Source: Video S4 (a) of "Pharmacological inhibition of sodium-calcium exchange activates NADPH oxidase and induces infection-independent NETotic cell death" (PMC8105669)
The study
The authors treat neutrophils isolated from the blood of healthy volunteers with amiloride-type drugs and ask how these affect intracellular calcium and sodium, reactive oxygen species and the release of extracellular DNA traps.

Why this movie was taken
It is a comparison for the amiloride-drug movies. The cells receive ionomycin, a calcium ionophore (final 1 µM), added at time 0. They were loaded with Fura Red AM (calcium, shown in red; the dye gets dimmer when calcium rises and brighter when it falls) and CoroNa Green AM (sodium, shown in a separate green movie). Blue is most likely Hoechst 33342 in the nuclei, as stated for the companion vehicle movie. Single panel, live imaging in a glass-bottom dish, one image every 20 s; printed clock in min:s, 00:00 to 02:40. Scale bar 10 µm.

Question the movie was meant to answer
Does the calcium signal in the neutrophils change after the compound is added, and if so, when and in which cells?

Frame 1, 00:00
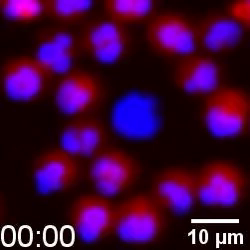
These are human blood neutrophils, short-lived innate immune cells whose segmented nuclei show here as two or three Hoechst-stained lobes in many cells. A resting neutrophil normally holds cytosolic calcium near 100 nM, roughly ten thousand times below the outside, by pumping it out of the cell and into stores. Receptor signals release the stores and open plasma-membrane channels, and the resulting rise drives degranulation, oxidase activity and, if sustained, PAD4-dependent chromatin decondensation and trap release. Ionomycin bypasses the receptors by carrying calcium across membranes, so it tests whether these cells and their dye can report a rise, which would appear as Fura Red dimming.

At time 0 most cells retain Fura Red around and over compact nuclei, consistent with intact membranes and calcium not yet strongly raised. Its brightness differs between neighbours, but with one intensity, uneven loading, focus and calcium cannot be separated; each cell must be its own baseline. The dye's lopsided position may reflect off-centre nuclei, though its similar direction in many cells suggests some channel offset.

The central cell is different: its nucleus is swollen to about 10 µm, has lost its lobes and lacks detectable Fura Red. It was probably already dying, perhaps with decondensing chromatin and a leaky membrane, so ionomycin is unlikely to be the cause.

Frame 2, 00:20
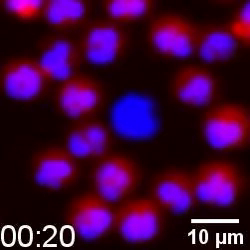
The neutrophils show no clear shared calcium rise in the first 20 s: Fura Red remains in nearly all the cells that had it, without field-wide dimming. Just left of the swollen nucleus, one cell's bright dye cap has shrunk, but its lobes have turned and now overlap that area, so rearrangement explains this as well as calcium does. In other leukocytes ionomycin usually acts within seconds to tens of seconds, so the drug may still be mixing, or the rise may be too small for this single-intensity readout.

Several cells have moved. Those to the right of the swollen nucleus shift together by about 3 µm, while that nucleus and most of the lower cells barely move, which rules out simple stage drift. Crawling could reach this speed, but the shared direction suggests flow from the addition pushing loosely attached cells.

Two cells at the upper edges hold dye below their nuclei, so channel offset cannot explain every cap.

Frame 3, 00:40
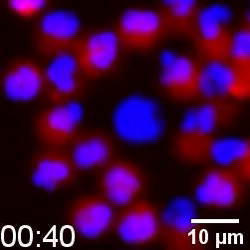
The neutrophils begin to dim slightly at 40 s: Fura Red in cells that hardly moved, below and left of the swollen nucleus, is about 11% lower than at 20 s, each by 5-20%, and most travelling cells fall too. In the companion movie of the same field the sodium dye does not fall like this, so the first calcium rise has probably begun. The change is small and hard to see by eye; most of the dye signal remains, and one upper cell looks brighter instead, perhaps through overlap or a shift in height.

The obvious event is transport. Cells above and right of the swollen nucleus travel together by roughly 3-7 µm. Twenty micrometres a minute is within reach of a crawling neutrophil, but the common direction favours flow carrying weakly attached cells. In several of these travellers, dye now lies ahead of the nucleus along the path, sometimes almost detached from it, whereas stationary cells keep their earlier caps. Probably the channels were exposed in turn while cells moved, so nuclei that lost overlying dye need not have gained calcium. Such motion could also explain one upper-edge cap cited earlier against channel offset.

The swollen nucleus stays dye-free and has not clearly expanded, so its chromatin shows no new decondensation.

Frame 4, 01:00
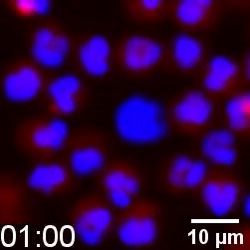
The neutrophils now show a large shared response: between 40 and 60 s Fura Red falls in nearly all of them to about half its 20 s level, as expected when ionomycin carries calcium inward and empties stores. Barely moving cells below the swollen nucleus fall as much as moving ones, so transport cannot explain it. The suddenness argues against bleaching, and the sodium dye in the same cells does not fall in the companion movie, which argues against a focus shift. The delay probably reflects mixing.

Two cells at the upper left and right edges keep a small, intense dye spot, and a cell left of the swollen nucleus keeps a fainter one. They may lag, or hold dye in a compartment that does not follow cytosolic calcium.

Flow is strong in the same interval. Cells right of the swollen nucleus are carried roughly 9-15 µm, too fast for ordinary crawling, while those above and left move about 2-7 µm; the same fluid may be bringing the drug. Dye sits back over most nuclei, but still leads the nucleus in a left-hand cell and one below right, in keeping with sequential exposure. The swollen nucleus is unchanged, and no other nucleus is clearly decondensing.

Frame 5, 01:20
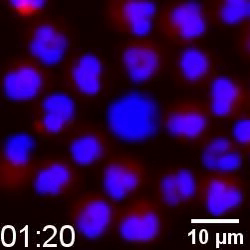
The neutrophils hold the calcium rise: Fura Red stays about as dim as at 60 s, with no field-wide recovery. This fits ionomycin carrying calcium inward faster than pumps remove it, although one dye intensity cannot say how high calcium is. Lower cells, displaced only 1-2 µm, keep weak halos, so the persistence does not depend on transport.

The upper-left cell retains its intense spot as its nucleus shifts over it, favouring dye held in a compartment or an unresponsive cell over a brief lag. The right-edge cell is now partly outside the field with no spot visible, so its loss cannot be called a response.

Many cells above, left and right of the swollen nucleus move another 2-5 µm, and one on the left about 7 µm to the field edge. The swollen nucleus itself moves about 1.5 µm leftward, and several lower cells shift slightly upward, against the earlier downward drift. One uniform flow no longer suffices; swirling fluid or some crawling is possible.

Nuclei remain compact and lobed, and the swollen one has not clearly grown, so this calcium rise has produced no visible decondensation.

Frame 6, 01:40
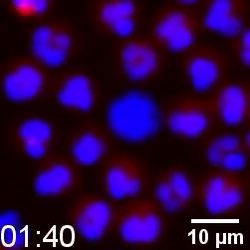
The neutrophils keep their calcium raised: Fura Red halos stay about as dim as at 80 s, with no recovery in either the settled cells below the swollen nucleus or the moving ones. Inward leak through ionomycin therefore probably still outpaces the pumps, unless the dye is near its floor. The upper-left cell keeps its intense spot. A fainter spot left of the swollen nucleus travels with its cell and now overlaps the lobes, suggesting dye held in a compartment.

Adhesion differs between neighbours. Several cells barely move, while that spotted cell travels about 7 µm and others roughly 3-5 µm, some leftward and some rightward. The left-edge cell has vanished; if it is the nucleus now at the lower-left corner, it covered about 17 µm in 20 s, too fast for ordinary crawling. Its dye lay ahead in that direction at 80 s, supporting flow plus sequential exposure. Fluid parting around attached cells could explain the diverging paths.

Nuclear lobes turn but stay compact, and the swollen nucleus is unchanged.

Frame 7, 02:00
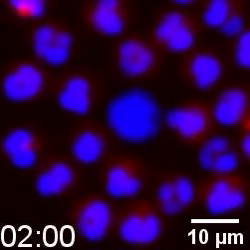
The neutrophils still hold their calcium high two minutes in: Fura Red has not recovered, and in the nearly stationary cells below the swollen nucleus it has slipped about 10% below its 80 s level. Pumps have therefore produced no visible recovery. The slow decline suggests the dye was not fully at its floor; calcium may still be creeping up, or dye may be leaking or bleaching.

The upper-left cell keeps its intense spot. Another has appeared at the right edge, perhaps from the bright cell that left view earlier, though a newcomer is equally possible, so it is not evidence of falling calcium. In the left-hand spotted cell, the spot now sits in the notch between lobes, on the side away from its roughly 4 µm travel. This suggests the cell or nucleus turned around a dye-rich compartment; sequential exposure alone predicts dye ahead.

Most other cells move only 0-2 µm, so transport is easing, but the lower-left corner cell has gone, consistent with weak attachment. Several nuclei turn or show their lobes more separately without swelling, and the swollen one is unchanged.

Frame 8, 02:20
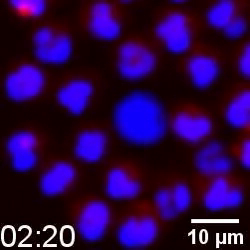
The neutrophils keep their calcium high at 140 s. Fura Red in the settled lower cells shows no recovery and drifts slightly lower still, about 13% below its 80 s level, so influx through ionomycin probably still matches or exceeds pumping, although slow dye loss could add to the fall.

The upper-left cell keeps its intense dye spot. In the left-hand spotted cell, dye now overlies the upper lobe instead of the notch after a shift of under 1 µm, so the nucleus probably turned beneath a dye-rich compartment. The right-edge signal is weaker but cut by the field border, so it shows no late response.

The swollen nucleus moves about 1.5 µm rightward with its right-hand neighbour, undoing its earlier leftward shift, without clear enlargement. Cells just below drift the opposite way, favouring swirling fluid. One curved, lobed nucleus there becomes dimmer and blurred at unchanged size while its neighbours stay sharp. Its sodium dye also dims in the companion movie, as expected if the cell tilted or left focus; early chromatin loosening is possible but unsupported without swelling.

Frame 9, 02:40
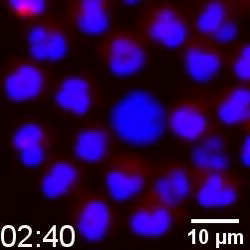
The neutrophils end the recording with calcium still raised. About 100 s after the drop, Fura Red in the settled cells below the swollen nucleus has not recovered and has drifted down to about 40% of its level at 20 s, from about half at 60-80 s. Vehicle-treated cells lose only a few per cent over a similar time, so this slow fall may be a further calcium rise or ionomycin-related dye loss. One lower cell shows a broader dye cap as its nucleus becomes more notched, but its total dye does not increase, so this probably reflects rearranged cytoplasm or rotation.

The upper-left cell keeps its intense spot. In the left-hand spotted cell, the nucleus shifts about 2 µm while the spot stays almost in place, again suggesting that nucleus and dye-rich compartment move partly independently. Upper cells drift 1-2.5 µm leftward, but a bottom cell moves about 3 µm the other way, so motion remains mixed.

The blurred nucleus still shows separate lobes, and another becomes blurred as it moves, favouring tilt or defocus over chromatin loosening. The swollen nucleus has not clearly enlarged since 140 s. The calcium response is therefore nearly shared and sustained, without visible trap release by 160 s.

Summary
Neutrophils keep resting cytosolic calcium low by pumping it out of the cell and into stores. Ionomycin bypasses receptors by carrying calcium across membranes, and Fura Red reports the rise by dimming. Dye signal did not fall by 20 s and was about 11% lower by 40 s, while many cells were carried several micrometres, probably by flow from the addition. Between 40 and 60 s, when this flow was strongest, Fura Red fell to about half in nearly all cells, including settled ones below the swollen nucleus, as expected if influx and store release overwhelm the pumps. It stayed low and drifted to about 40% by 160 s, so pumping produced no visible recovery. A few cells kept bright dye spots. Motion eased by about 120 s.

Lobed nuclei turned but stayed compact, and no DNA trap appeared. The central, swollen, dye-free nucleus was abnormal from the start, so ionomycin did not begin its change.

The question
Yes: calcium appears to start rising between 20 and 40 s, rises mainly between 40 and 60 s in nearly every neutrophil that can be judged, and stays raised to 160 s. The movie answers this clearly for the main drop and its sharing, but only partly for onset, size and cause. The 00:40 and 01:00 frames bracket the main drop, and 02:00 and 02:40 show no recovery. Settled lower cells are the best evidence. The companion sodium movie of the same cells shows no matching loss, which argues against focus, and the vehicle movie shows no comparable drop, which argues against bleaching or addition alone. The upper-left cell's response is uncertain because of its lasting spot; edge cells and the dye-free nucleus cannot be scored. One dye intensity prevents measuring calcium, and the slow late fall may include dye loss.

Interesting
1. The swollen nucleus looks roughly 10% wider at 02:40 than at 00:00 (about 9.7 to 10.7 µm), a trend too small to see between successive frames. It may be slowly decondensing or swelling osmotically, but ordinary nuclei also look about 6% wider and vehicle nuclei widen slightly, so growing Hoechst signal probably explains part of it. Confidence is low. Z-stacks with a membrane-impermeant DNA dye and citrullinated-histone staining would test it.

2. Two settled lower cells show nuclear notches facing their dye caps, visible by 01:20 and clearer at 02:40. Calcium-driven cytoskeletal change might reshape the nucleus, but vehicle nuclei show similar notches and similar changes of outline, so rotation is at least as likely. Confidence in a true shape change is low to moderate, in its cause low. Three-dimensional imaging with tubulin and actin labels, with and without external calcium or myosin inhibition, could separate them.

3. Compact dye spots persist in the upper-left and left-hand cells after the surrounding signal falls. The left-hand spot was already present before the drop, and a vehicle-treated cell also holds a lasting bright spot, so ionomycin need not create them. Fura Red may be trapped in an organelle; a dye aggregate is possible. Confidence in persistence is high. Ratiometric excitation and co-labelling of granules, lysosomes or mitochondria would show where the dye sits and whether it still senses calcium.

